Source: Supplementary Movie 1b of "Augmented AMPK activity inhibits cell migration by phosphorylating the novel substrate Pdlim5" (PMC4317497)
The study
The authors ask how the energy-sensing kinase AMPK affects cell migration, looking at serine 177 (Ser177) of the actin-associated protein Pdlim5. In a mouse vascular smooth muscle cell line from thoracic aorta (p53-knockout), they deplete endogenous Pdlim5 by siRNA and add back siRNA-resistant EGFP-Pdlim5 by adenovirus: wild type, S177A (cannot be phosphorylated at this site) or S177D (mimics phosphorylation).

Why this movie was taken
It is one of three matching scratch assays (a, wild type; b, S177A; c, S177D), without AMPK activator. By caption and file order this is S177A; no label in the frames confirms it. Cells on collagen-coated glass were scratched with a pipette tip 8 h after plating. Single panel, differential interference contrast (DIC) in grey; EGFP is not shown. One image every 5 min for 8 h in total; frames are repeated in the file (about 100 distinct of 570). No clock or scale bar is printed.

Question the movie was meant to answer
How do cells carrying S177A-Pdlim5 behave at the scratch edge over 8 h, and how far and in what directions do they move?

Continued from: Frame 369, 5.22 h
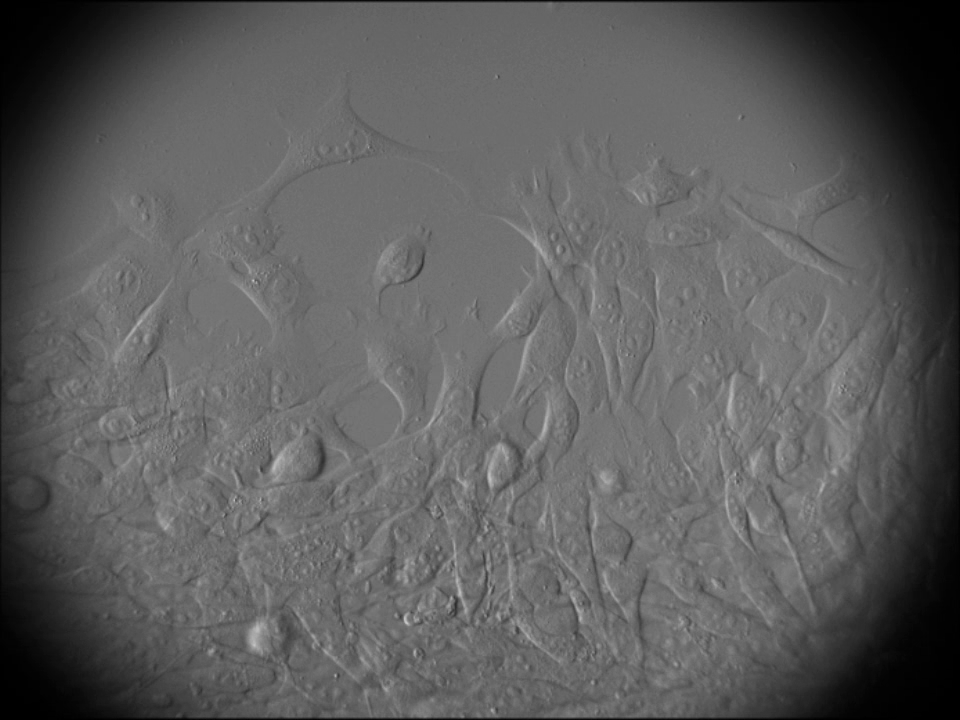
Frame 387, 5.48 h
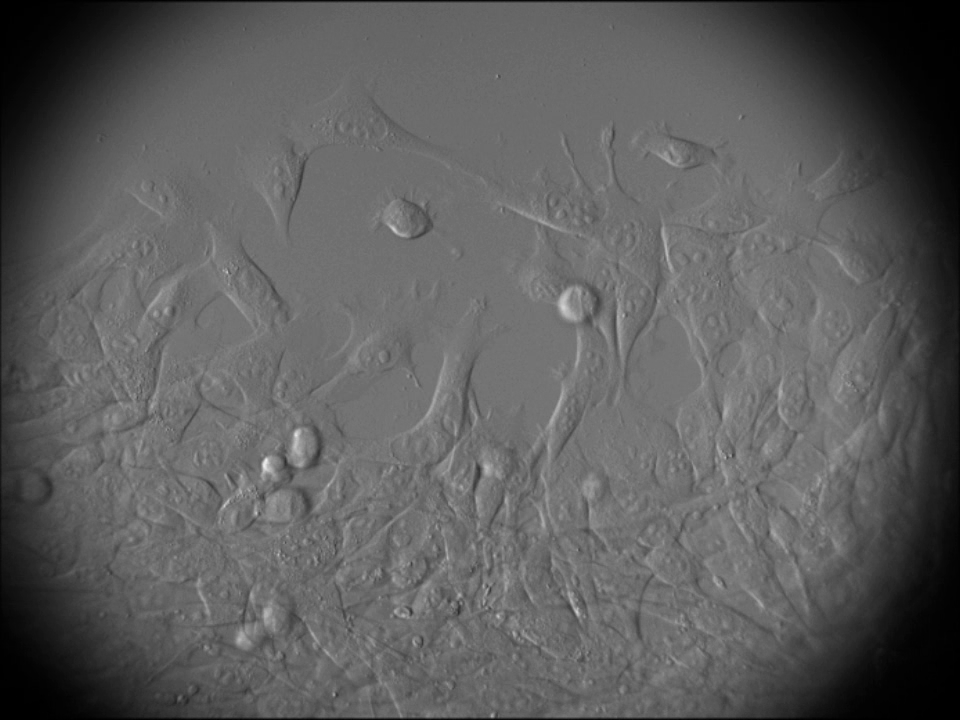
Mitosis and rear release together are now breaking the edge into separate strands. The cell that balled up last time becomes a sphere by 5.30 h, furrows by 5.39 h and splits, confirming mitosis as the cause of its withdrawal. Its rounded neighbour and a cell deep in the crowd also become pairs. A long spindle behind the spiky group rounds up between 5.35 and 5.39 h, leaving a wide gap; a faint line across it at 5.48 h may be a metaphase plate.

The tethered cell finally loses its tail, apparently leaving a fragment on the collagen, and moves forward while staying round and spiky. A follower squeezes ahead beside the bridging cell, then frees its rear. The bridging cell loses its arch on that side but stays joined to the spiky group, whose nuclei advance while its front narrows to long, thin projections, suggesting reduced lamellar spreading. The stalled front-runner contracts, then moves ahead as a short spindle. Cells gain ground individually, leaving a gappy sheet.

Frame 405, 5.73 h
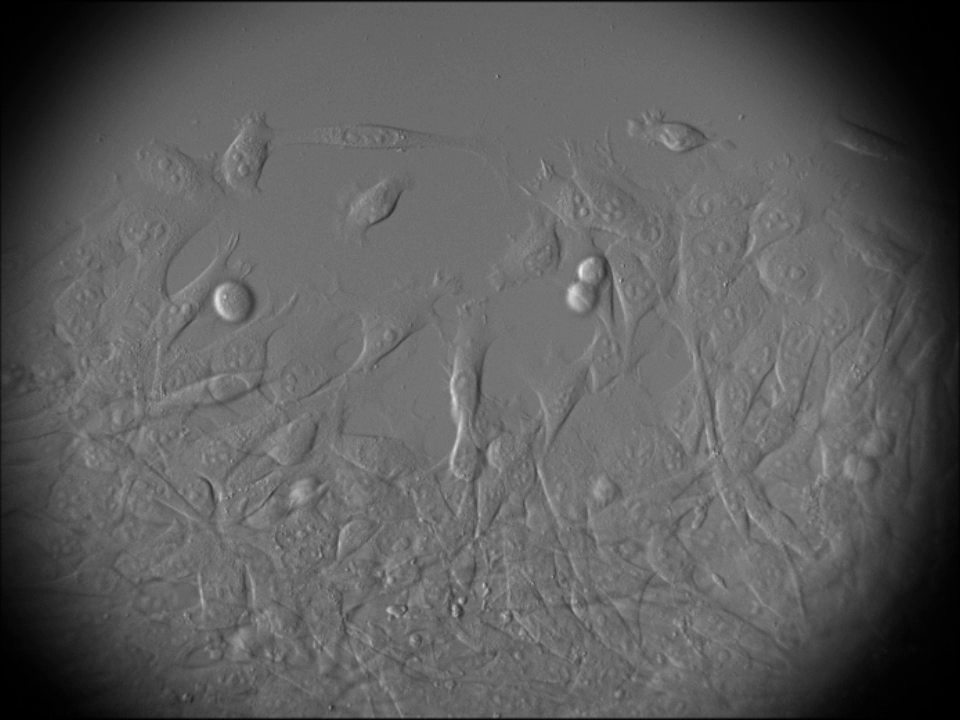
Tether failure and mitosis keep reshaping the edge, but little of this movement becomes forward travel. By 5.56 h the bridging cell snaps its link to the spiky group; its arm recoils, and the group's nearest cell bunches up before respreading with short spikes in place of its long projections. This is expected if both had been pulling on the strand under actomyosin tension. The freed cell then stretches into a thin spindle along the wound, apparently touching the follower, and its nucleus gains no ground. The once-tethered cell travels mostly sideways, while a far-flank cell contracts, then breaks ahead as a spindle.

The sphere behind the spiky group elongates and divides by 5.65 h, supporting the metaphase-plate reading. On the opposite flank, a spindle shortens to a sphere by 5.73 h, leaving probable retraction fibres, so it is likely entering mitosis. Earlier daughters flatten behind the edge, while a fan-shaped cell abruptly narrows into a thick column, widening the gap beside it.

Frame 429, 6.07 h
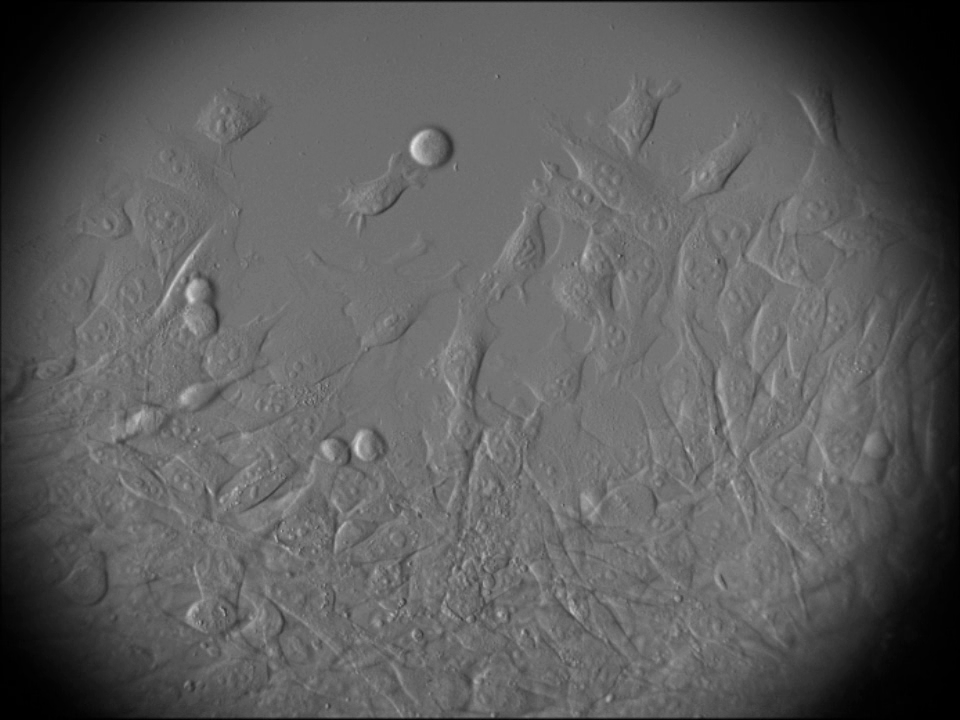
Mitosis now stops the foremost cell while divided cells behind it re-adhere. The freed bridging cell keeps its spindle shape until 5.84 h, shortens to an oval by 5.90 h and is a sphere by 6.01 h, almost certainly entering mitosis, so its stalled nucleus may partly have reflected that approach rather than poor traction. The opposite-flank sphere divides by 5.90 h, confirming my mitotic reading. Two more cells behind it round up and split by 6.01 and 6.07 h, the first after showing a band that is probably its chromosome plate. The daughters behind the spiky group flatten by 6.07 h.

Crawling continues among non-dividing cells. The follower moves ahead on a thin tail, and far-flank cells turn toward open collagen with forked or spiky fronts. A cell in the central gap fans out a broad lamella, yet its nucleus hardly moves, so protrusion again outpaces body translocation. The once-tethered cell also gains little, with ruffles at both ends.

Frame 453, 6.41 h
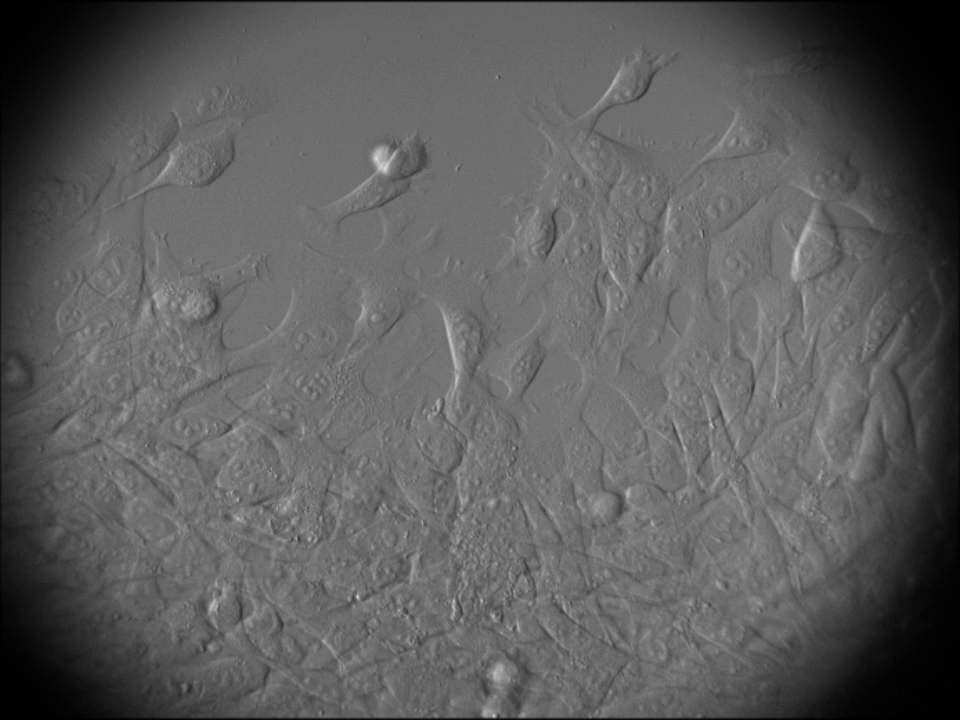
The foremost cell completes mitosis while the front around it advances by rear release. The sphere becomes two bodies by 6.24 h, confirming the mitotic reading. By 6.41 h one daughter is flattening with short spikes, partly over the neighbouring spindle, while the other stays round. Behind them, both recent pairs flatten by 6.24 h and merge back into the sheet, so re-adhesion again takes only minutes.

Tension still reshapes the margin abruptly. Between 6.30 and 6.35 h a long cell beside the spiky group loses its rear extension and bunches into an oval. On the broad leader's side, a taut triangular cell contracts into a granular mound, then extends a forked arm. Next to it, a teardrop cell moves its nucleus forward, trailing a tail.

The spiky group's leading cell also advances on a thin rear stalk, and a far-flank cell crosses into open collagen and flattens. Lamellae now fill more of the central gap, although the fan-shaped cell's nucleus still barely moves.

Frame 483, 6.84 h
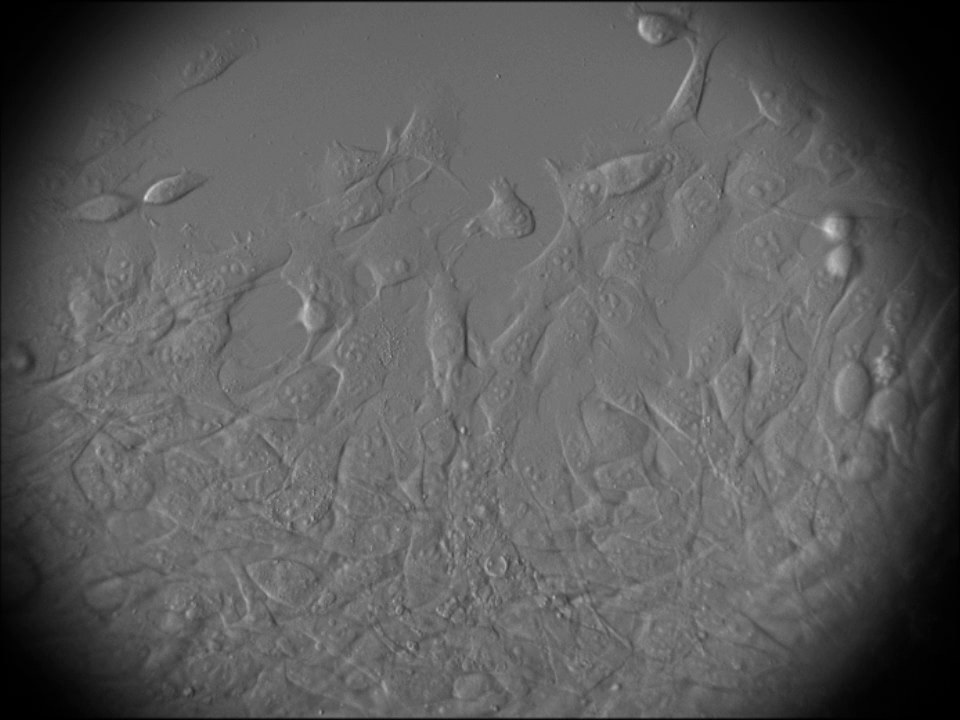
Mitosis converts two crawling edge cells into pairs while divided cells elsewhere regain adhesion. The teardrop cell on the broad leader's side rounds up by 6.48 h, becomes a sphere with a probable chromosome plate and splits by 6.77 h; its daughters are already spindles by 6.84 h. A triangular far-flank cell divides on a similar schedule, but its daughters remain round. The foremost cell's last round daughter flattens by about 6.70 h, and lamellae there fan toward open collagen.

Contraction without visible division continues. The spiky group's leader sheds its stalk abruptly, bunches, spreads and rounds again. A nearby round cell instead elongates backward until it meets the group. A gap opens behind the group by 6.48 h; thin lamellae later cover much of it, but a frontal cell bunches into an oval, perhaps entering mitosis, and the main front gains little. The cell beside it moves forward, yet another gap opens on the broad leader's side as a cell there bunches up, so probable recoil again offsets part of the advance.

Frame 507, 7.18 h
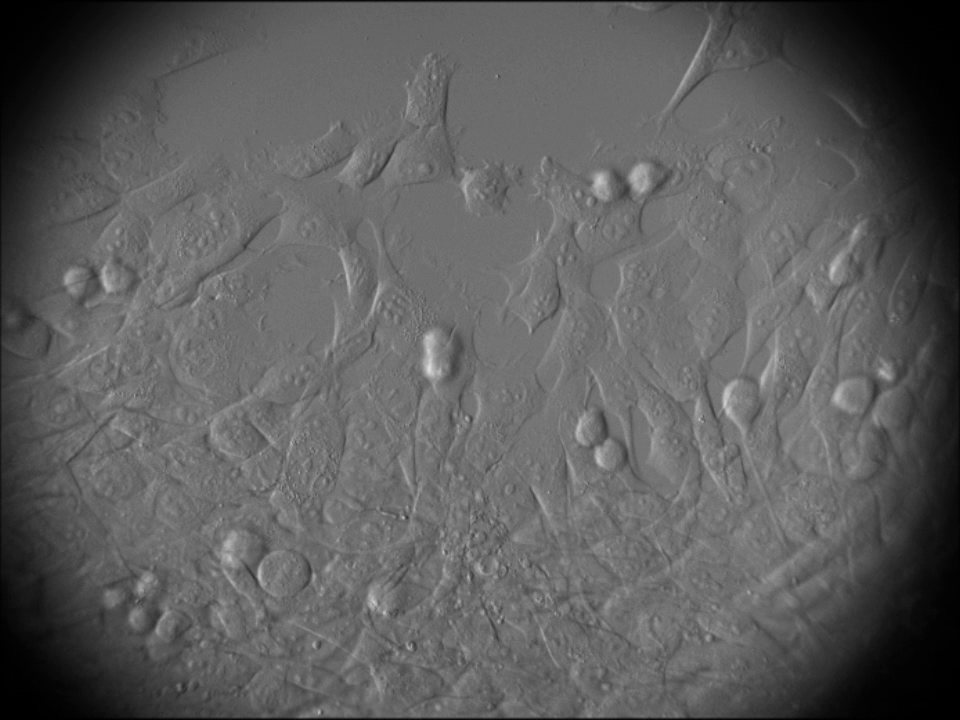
Mitosis now comes in a cluster, and the rounding cells enlarge the central gap. The main front's oval cell shows a probable chromosome plate at 7.01 h and is two bodies by 7.18 h, so its bunching was mitotic entry. A long cell at the base of the central gap pulls in its front, rounds up and begins to furrow by 7.18 h. Another cell behind it, and one on the broad leader's side, each become pairs. Lost spread area leaves bare collagen that thin neighbours only partly cover.

Non-dividing cells still travel. What is probably the fan-shaped cell narrows to a rear tail, then moves its nucleus forward by several nuclear widths and sheds the tail, so rear release ends its stall. Ahead of it, one daughter of the former foremost cell stretches as a column into the wound, so division has not ended that lineage's advance. The bunched cell nearby extends and retracts, ending knobbly with little net gain. The teardrop cell's daughters flatten, restoring adhesive edge.

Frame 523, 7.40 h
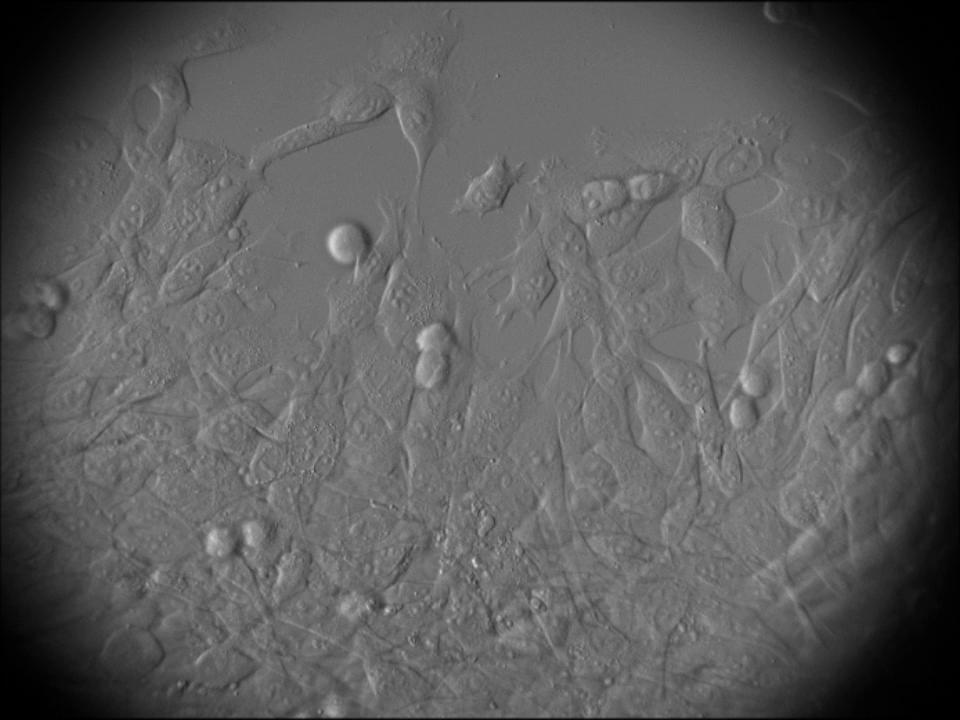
Rounding of the cell that bridged its front opens the gap on the broad leader's side into the wound, while the leaders there crawl ahead. That cell becomes a smooth sphere between consecutive images; mitotic entry or recoil after adhesion failure could explain this, since it has not divided by 7.40 h. Ahead of it, the column-shaped cell fans into a broad lamella and moves on, and the cells beneath move their nuclei forward, drawing out a taut rear tail and a long side link, so traction is strong but release incomplete. The knobbly cell nearby becomes angular and spiky with little net gain.

The cell at the central gap's base completes cytokinesis, and a teardrop-shaped cell toward the far flank and another deep in the crowd become pairs. Two pairs from last time flatten back into the sheet, and the main front's daughters begin to spread. Behind them, a cell narrows to a diamond held by taut arms, opening fresh space. Far out in the wound, a long-tailed cell pulls in and rounds up.

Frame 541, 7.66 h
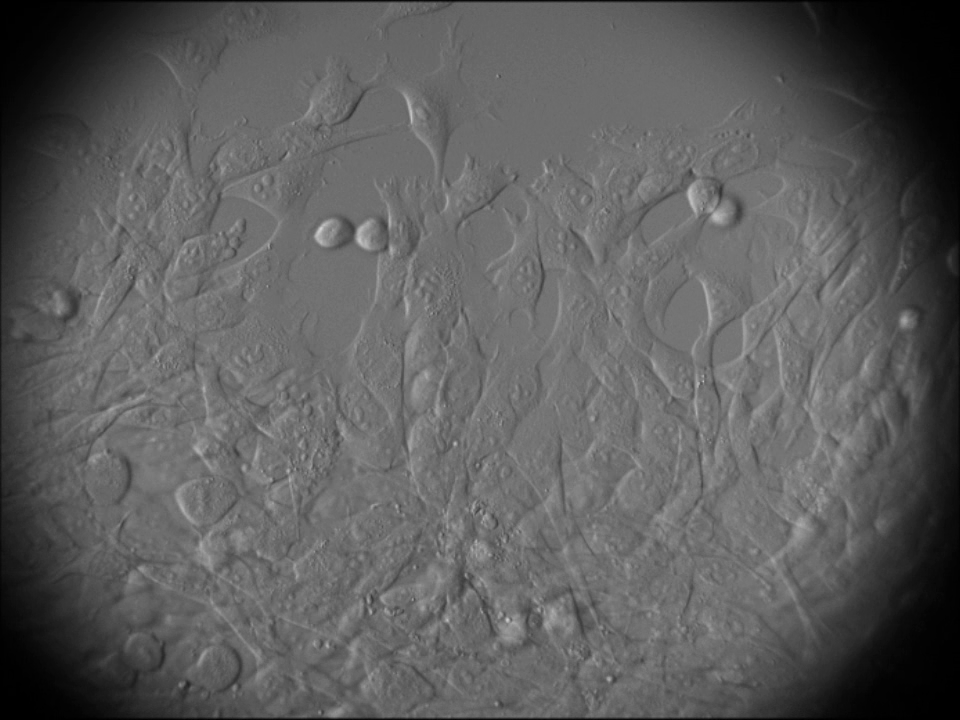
Mitosis accounts for both of last time's ambiguous contractions, while the foremost cell crawls out of view. The sphere in the gap on the broad leader's side becomes two bodies by 7.57 h, so its sudden rounding was mitotic entry rather than recoil. The diamond-shaped cell behind the main front balls up by 7.49 h and is a pair by 7.66 h, leaving the space around it open. The pairs at the central gap's base, between the two gaps and deep in the crowd flatten into the sheet, and the main front's daughters spread too, restoring adhesive edge.

The formerly column-shaped cell, a daughter of the earlier foremost cell, moves ahead and has mostly left the field by 7.57 h, drawing out narrow arms behind it. The teardrop-shaped leader it uncovers shows forked arms of its own, but its tail still holds and its nucleus stays put. Its oval companion grows spikes without advancing. Beside the new daughters, a cell drops its long rear extension and straightens toward the wound, which deepens the gap, probably by myosin-driven release. The knobbly cell finally spreads and seems to link with neighbours on both sides.

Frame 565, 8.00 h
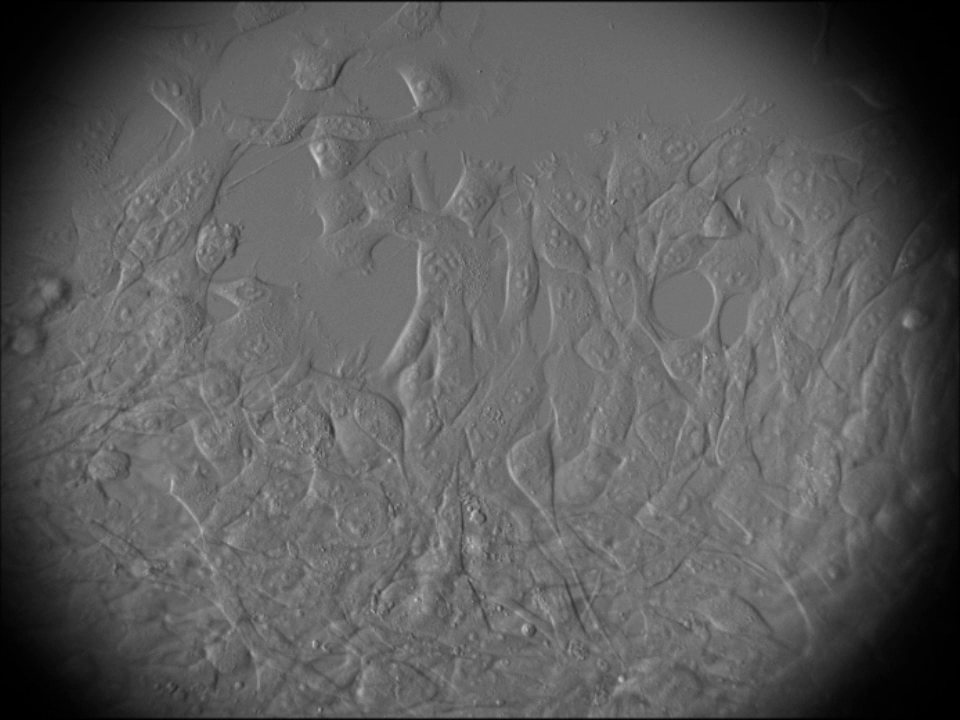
The leaders on the broad leader's side gain a little more ground, but the sheet behind them tears further. The teardrop-shaped leader's nucleus advances about half a nuclear length behind a compact fan while its tail thins, mostly before the tail vanishes between 7.94 and 8.00 h, so gradual weakening of the rear may matter more than the final release. Its oval companion also advances slightly. Behind them, two cells stretch into a narrow strand across the gap. Between 7.94 and 8.00 h the strand parts, and its ends bunch toward opposite sides, as expected of recoil under actomyosin tension. A broad cell bordering the gap also narrows into a thick cord.

The daughters in that gap elongate by 7.77 h and flatten by 7.94 h, while the main front's pair re-spreads more unevenly. A round cell in the crowd shows a probable chromosome plate, then divides by 7.83 h. A knobbly cell nearby blebs and shrinks without dividing, possibly an early dying cell.

After 8 h, cells have gained ground through repeated stretch and release, leaving the wound open. Whether S177A causes this still needs the wild-type comparison.

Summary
Smooth muscle cells advance over open collagen by repeating a cycle: lamellipodia and spikes extend, adhesions grip, actomyosin pulls the nucleus forward, and the rear lets go. DIC shows this cycle as shape; actin, myosin and Rac1 activity are inferred.

At 0 h cells polarize unevenly along a continuous sheet. From about 1.5 h links repeatedly tear and re-form, and by 3.04 h a tethered bridging cell leads while the broad leader rounds for division. Tails fail between about 3.6 and 3.9 h, freeing cells to crawl individually. By 5.22 h the edge lies several cell lengths beyond its start, so "modest" in my notes describes short intervals, not the total.

Mitosis interrupts crawling throughout: the foremost cell divides by 6.24 h, several others around 7 h, and daughters often flatten within minutes to half an hour. One daughter of that foremost cell crawls on and has mostly left the field by 7.57 h. At 8.00 h leaders reach the field edge over a sheet containing gaps, and the wound remains open in view.

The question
This movie answers it for one field. Presumed S177A cells stay protrusive and motile: cell-covered area in the central field rises from about 31% to 87% in 8 h. Net movement is toward open collagen; the bridging cell's nucleus goes forward four to five nuclear lengths between 2.4 and 5.2 h while drifting about two sideways. Individual cells also turn, retract, stall and spread from both ends, and division adds to the area.

In the matching movies, presumed wild type goes from about 37% to 88% and presumed S177D from about 30% to 62%. S177A therefore advances at least as far as wild type here, and S177D clearly less, agreeing with scratch assays in other work on these constructs, where only S177D slowed without a drug [PMC8342753]. Wild-type cells look more elongated and aligned, with fewer gaps, by eye. These are single fields without a scale; full fields and departing leaders limit the late values. Blocking Ser177 phosphorylation thus does not visibly stop migration at rest, but no movie in this set of three tests AMPK activation.

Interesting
1. Mitosis remodels the edge. Rounding cells withdraw, open gaps and then re-adhere (2.7, 4.2, 5.2-5.4 and 7-7.7 h); several contractions that resemble recoil or failed crawling were mitotic entry. I am confident of the divisions, less of their effect on closure. Label chromatin, block cell-cycle entry and compare tracks.

2. Rear release only partly sets speed. The bridging nucleus jumps nearly one nuclear length in ten minutes around tail loss at about 3.6 h, then stalls for twenty minutes; yet it moved as far while tethered (2.5-3.0 h) and again after 4.0 h without a new release. Another leader's nucleus advances while its tail thins, before it vanishes (8.0 h). A link to Pdlim5 is a guess. Image paxillin and myosin, perturb ROCK or calpain mildly, and compare tail lifetimes across constructs.

3. The front stalls in one sector, not everywhere. The spiky group's front advances about seven nuclear lengths by 5.2 h, then less than one by 8.0 h, while cells on the broad leader's side keep moving and fill space. The same sector of the wild-type field does not stall. Division, lost cohesion or contraction could contribute; my confidence in the stall is good, in its cause low. Track non-dividing cells in wider, replicate fields, with traction imaging.

